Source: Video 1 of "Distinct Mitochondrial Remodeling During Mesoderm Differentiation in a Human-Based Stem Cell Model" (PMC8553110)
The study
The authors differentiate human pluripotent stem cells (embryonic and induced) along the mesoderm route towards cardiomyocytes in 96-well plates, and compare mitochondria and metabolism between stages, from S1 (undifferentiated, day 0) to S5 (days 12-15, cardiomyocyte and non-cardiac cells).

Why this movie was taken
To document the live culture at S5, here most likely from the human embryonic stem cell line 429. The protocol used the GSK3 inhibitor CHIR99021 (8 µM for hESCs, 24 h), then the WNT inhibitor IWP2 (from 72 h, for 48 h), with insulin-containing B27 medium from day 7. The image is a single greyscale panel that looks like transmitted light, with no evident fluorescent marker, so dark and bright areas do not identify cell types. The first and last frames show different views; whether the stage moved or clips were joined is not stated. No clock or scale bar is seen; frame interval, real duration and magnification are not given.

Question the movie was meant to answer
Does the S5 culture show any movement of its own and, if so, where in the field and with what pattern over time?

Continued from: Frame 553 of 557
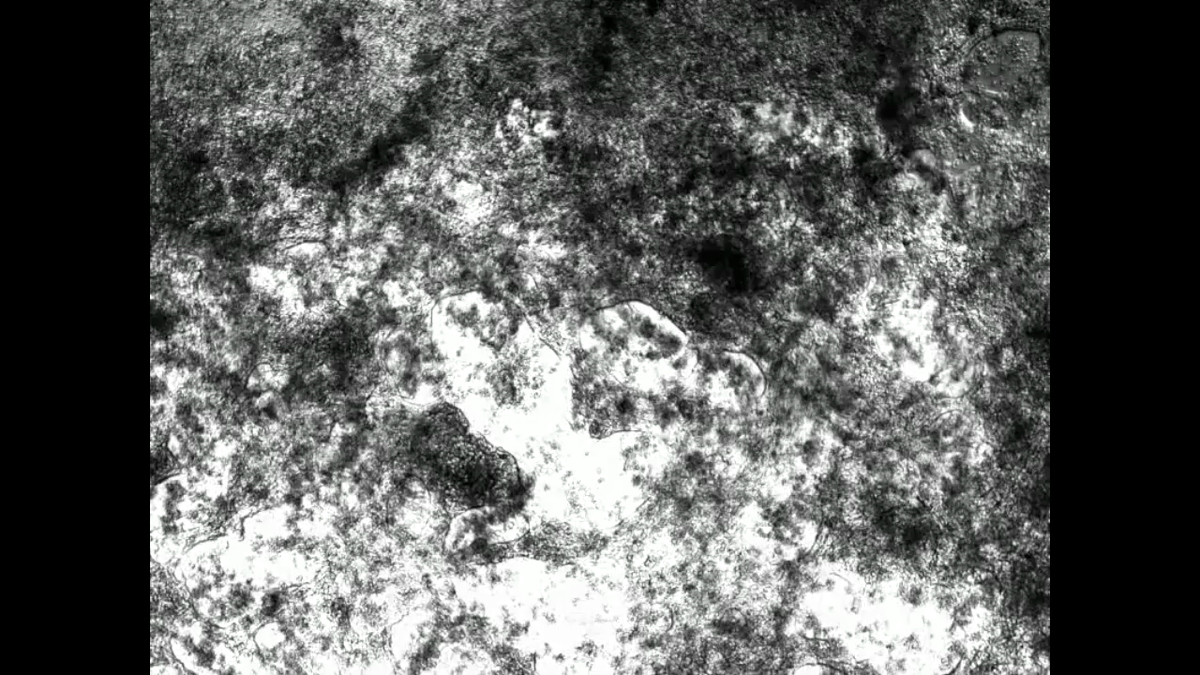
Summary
S5 should combine cardiomyocytes with non-cardiac cells. In similar human cultures, cardiomyocytes depolarise spontaneously, calcium triggers myosin-driven shortening, and gap junctions spread the beat. Relaxation follows as calcium is pumped away, with mitochondria supplying much of the ATP.

This movie shows crowded, uneven tissue in apparently separate wells, and two of these cultures beat. The movements are small, up to about 0.5% of the field's width, and are local: neighbouring regions move in different directions while the field stays put. The first culture shows about two cycles in frames 1–81 and, after a stage move, pulls at frames 107 and 140 on a small dense clump. In the second well, reached by frame 195, tissue away from the wall is pulled at about frames 256, 298 and 333. Farther from the wall, pulls recur at frames 397, 434, 469–473 and 507. Large shared displacements came from the stage, including the shift at frames 344–349, and shared dimming from the camera. Tissue probably from a third well was in view by frame 553, but panning left its contraction untested.

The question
Yes, the culture moves on its own, and the movement is rhythmic. The interval is about 33–36 frames in the first culture and about 37 frames in the best view of the second, with less regular intervals nearer the wall. If playback is at ordinary video rate, which is a guess, that is a little over one second per beat. Each pull is quick, within about one camera refresh where best resolved, and returns over some 15–20 frames, as expected when calcium is cleared more slowly than it is released.

The movement is not uniform. In the second culture, cells beside the mottled clear areas move first by this reckoning, and a narrow bridge follows 12–13 frames later in every beat. Tissue near the well wall moves least. The camera image refreshes only about every four frames, so the exact start of a beat and fast spread cannot be timed. Transmitted light does not show which cells contract and which are pulled.

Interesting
First, regions of one field reach their extremes at different points of the cycle, in an order that repeats from beat to beat (frames 390–531). In another human embryonic stem cell-derived monolayer, excitation travelled at about 35 mm/s on day 18 (PMC5339708), so these delays look long if playback is near real time. Weak coupling, slow propagation, separate groups with a fixed phase, or late passive movement could cause it. I am confident of the delays but not of the cause. Calcium imaging, a multielectrode array and connexin 43 staining would test it.

Second, tissue near the wall of the second well is nearly still, while thick tissue farther away beats (frames 205–365), and movement also fades toward the finer-grained zone of the first culture (frames 98–151). These zones may contain fewer cardiomyocytes, or be more firmly anchored. Confidence in a cause is low. Troponin T and vimentin staining across a whole well would help.

Third, rounded, sharply bordered clear areas occur in both cultures, with narrow bridges that are tugged by the beat (frames 1, 387, 409). They could be fluid-filled cavities, perhaps lined by endothelial or epithelial-like cells, or thin areas opened by contractile tension. I am confident of the pattern but unsure of its cause. Confocal stacks, CD31 and E-cadherin staining, and blebbistatin or laser cutting of bridges would test this.

